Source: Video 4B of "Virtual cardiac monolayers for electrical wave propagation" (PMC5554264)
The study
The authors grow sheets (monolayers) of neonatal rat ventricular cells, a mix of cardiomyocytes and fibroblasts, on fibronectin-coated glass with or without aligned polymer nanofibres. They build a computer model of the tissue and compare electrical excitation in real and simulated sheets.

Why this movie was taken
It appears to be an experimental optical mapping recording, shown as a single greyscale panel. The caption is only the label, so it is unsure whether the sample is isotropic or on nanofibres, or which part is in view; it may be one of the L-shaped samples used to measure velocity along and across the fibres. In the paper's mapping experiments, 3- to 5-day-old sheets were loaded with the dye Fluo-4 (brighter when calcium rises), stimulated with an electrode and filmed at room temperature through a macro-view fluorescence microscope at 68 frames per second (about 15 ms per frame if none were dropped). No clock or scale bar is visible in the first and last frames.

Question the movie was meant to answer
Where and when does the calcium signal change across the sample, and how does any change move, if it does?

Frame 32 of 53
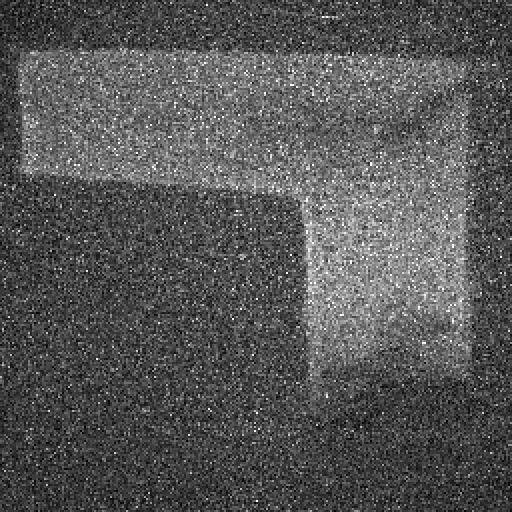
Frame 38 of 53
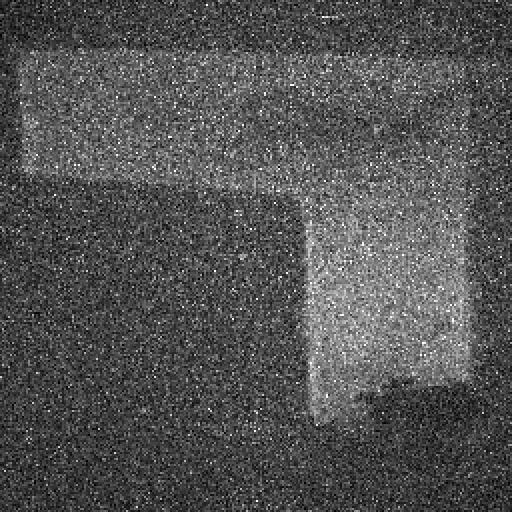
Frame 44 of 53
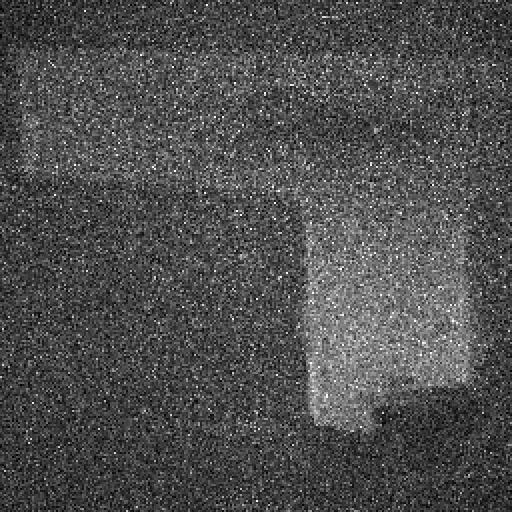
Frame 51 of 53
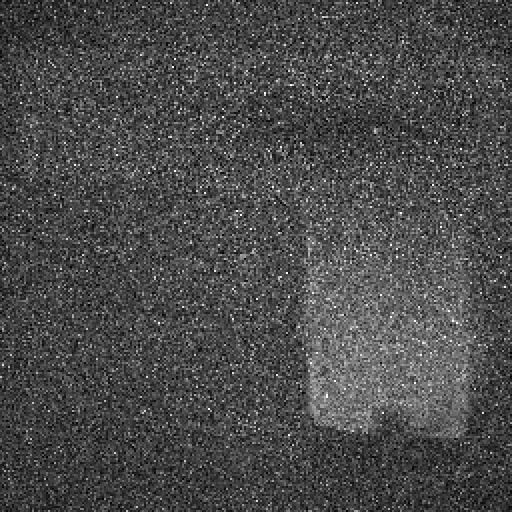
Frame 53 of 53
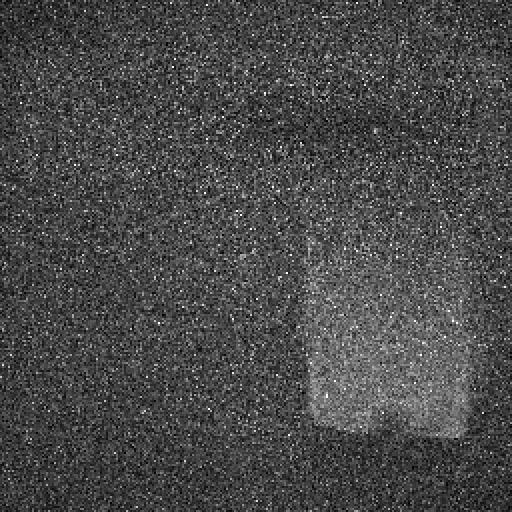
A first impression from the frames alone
Conduction stalls about 0.2 s at a straight line that runs roughly parallel to the inferred fibre axis, then resumes. In the frames, the outer half of the front reaches a sharp line by about frame 33. It stays there while tissue just behind is fully bright, and the corner beyond fires only around frames 45 to 50. The same line edged the brightest patch in frame 1, so the corner probably lagged in the previous beat too. The line runs roughly along the direction of the fast arm, which is the probable fibre direction, and it ends about midway across the arm. Inference: a few fibre bundles may be separated side to side (a tear, a fibre gap or a fibroblast seam), which removes transverse coupling while each side stays excitable. A delay this long over such a short distance is much slower than the neighbouring transverse front. It is known from strand cultures that fibroblast bridges can relay excitation with large local delays, so a weak bridge or a roundabout path is plausible. Such a site could turn into unidirectional block at faster rates.

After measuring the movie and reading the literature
Heart-cell wave pauses at an invisible line
In one sheet of rat heart cells, the calcium wave is held up for about 0.15 to 0.2 seconds at a sharp line near the end of its slow arm before the corner beyond lights up, and the fading of the beat before shows a similar lag at the same place.

No test of cause is possible here: this field has no staining, voltage recording, second pacing rate or reverse pacing. What follows is firm on the delay and cautious on its reason.

The stall is real in this one sample. The calcium front descends the slow arm of the L at 8-9 px per frame. Near the blunt end, the outer half stops at a sharp line at about y 385. The step across it exceeds 8 frames in 10 of 10 outer columns and 0 of 6 inner ones; the same spacing higher in the arm gives 0 of 133. The median step is about 13 frames (0.19 s at 68 fps), of which ordinary conduction explains 3-4, leaving an excess near 0.14 s. At the line, 11.6 frames pass in about 0.7 mm. Tissue beyond it brightens almost normally.

The beat before seems to have lagged in a similar way. In its decay, lag across the line exceeds 8 frames in 10 of 10 outer columns at one level and 9 of 10 at another, against 0 and 1 of 6 inner ones; single columns scatter by several frames. Region averages give 15.8-18 frames against 15.6 in the filmed beat. The video is probably time-filtered, but filtering treats all regions alike.

The best reading is a fixed weak-coupling boundary. The reader's mechanism, side-to-side separation of fibre bundles, is not sufficient, because entry round the inner end along the inferred fibre direction is also slow. The detour is only partly supported. Just under the line the corner fires from inner to outer (r 0.91), but deep rows show no such order and fire later in 8 of 8 columns, which leakage through the line would also give. No static seam is visible. Refractoriness is less likely but not excluded by two beats.

The paper reports transverse zig-zag conduction, but the passages read do not mention this stall. Figs 6, S1 and S2 show what appears to be the same sample, cropped about 2 mm above the line by my scaling. The simulated anisotropic sheet has steps of this general kind and the isotropic one has none over 25 frames. The other experimental movie, isotropic, does not repeat it.

Blocks, detours and delays are known in such cultures from the same group (PMC6438583). What is left as new is one measured, sharp, partly fibre-parallel line in a nanofibre sheet. It may be a preparation flaw, and any role in unidirectional block is untested.

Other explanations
1. Pure side-to-side uncoupling of fibre bundles, the reader's version (25%, a subtype of the barrier reading). For: line nearly parallel to the inferred fibres. Against: entry round the inner end, along the fibres, is also slow, about 24-32 px in 8-10 frames. 2. Fibroblast bridge (15%, also a subtype): known up to 300 µm; untestable without staining. 3. Refractoriness or slow calcium recovery (12%). For: the corner fires late in both beats and its calcium is still falling when the front arrives. Against: about 0.6 s since its last activation (inferred) and a sharp stationary edge. Needs other pacing rates. 4. On-time voltage with delayed calcium (5%). Against: near-normal amplitude and orderly spread; needs voltage dye. 5. Artefact of filtering, splice or display (3%). Against: 0 of 133 control tests under the same processing, no frame jump, present in rise and decay. 6. Independent pacemaker in the corner (3%). Against: similar lag in two beats; not excluded. 7. Ordinary zig-zag conduction of a fibrotic anisotropic sheet, at its extreme (overlaps the main reading): Video 4D produces such steps.

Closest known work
Nearest: PMC6438583 (opened at matching passages), same group: Fluo-4 mapping of neonatal rat monolayers with 66% non-conducting cells, waves blocked at sites, detouring and continuing after short delays; re-entry from unidirectional block in simulation. Same: local blocks, detours, delays. Left as new: one sharp line partly parallel to the inferred nanofibre axis, in a nanofibre sheet, with its delay measured column by column and seen in two beats. Also opened: PMC12787915, about 10 frames at 34.6 fps (about 0.29 s by arithmetic) from monolayer to a cell on a PCL fibre; PMC4201087, review of delay and unidirectional block at structural discontinuities; PMC12909674, review citing fibroblast relay up to 300 µm (Gaudesius 2003, primary not opened); PMC6972912, model of elongated obstacles; PMC5644204, delayed activation in co-cultured regions. Listing only: PMC4629901.

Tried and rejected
Went against the reading: deep corner rows show no inner-to-outer order (r -0.15) and fire later than rows under the line in 8 of 8 columns, so the detour claim was narrowed. Beat-1 decay lags in single columns scatter widely (one outer value 7.2, one inner 8.6). No static seam in averaged frames. Free-gain fit of decay curves was ill-conditioned and dropped. Excess delay is about 0.14 s, less than the reader's 0.2 s. Rejected: splice or loop; ordinary transverse conduction (0 of 133); dead corner. Video 4A's island is not a repeat: core amplitude about half. Not possible here: staining, voltage dye, pacing-rate or reverse-pacing tests, raw frames.

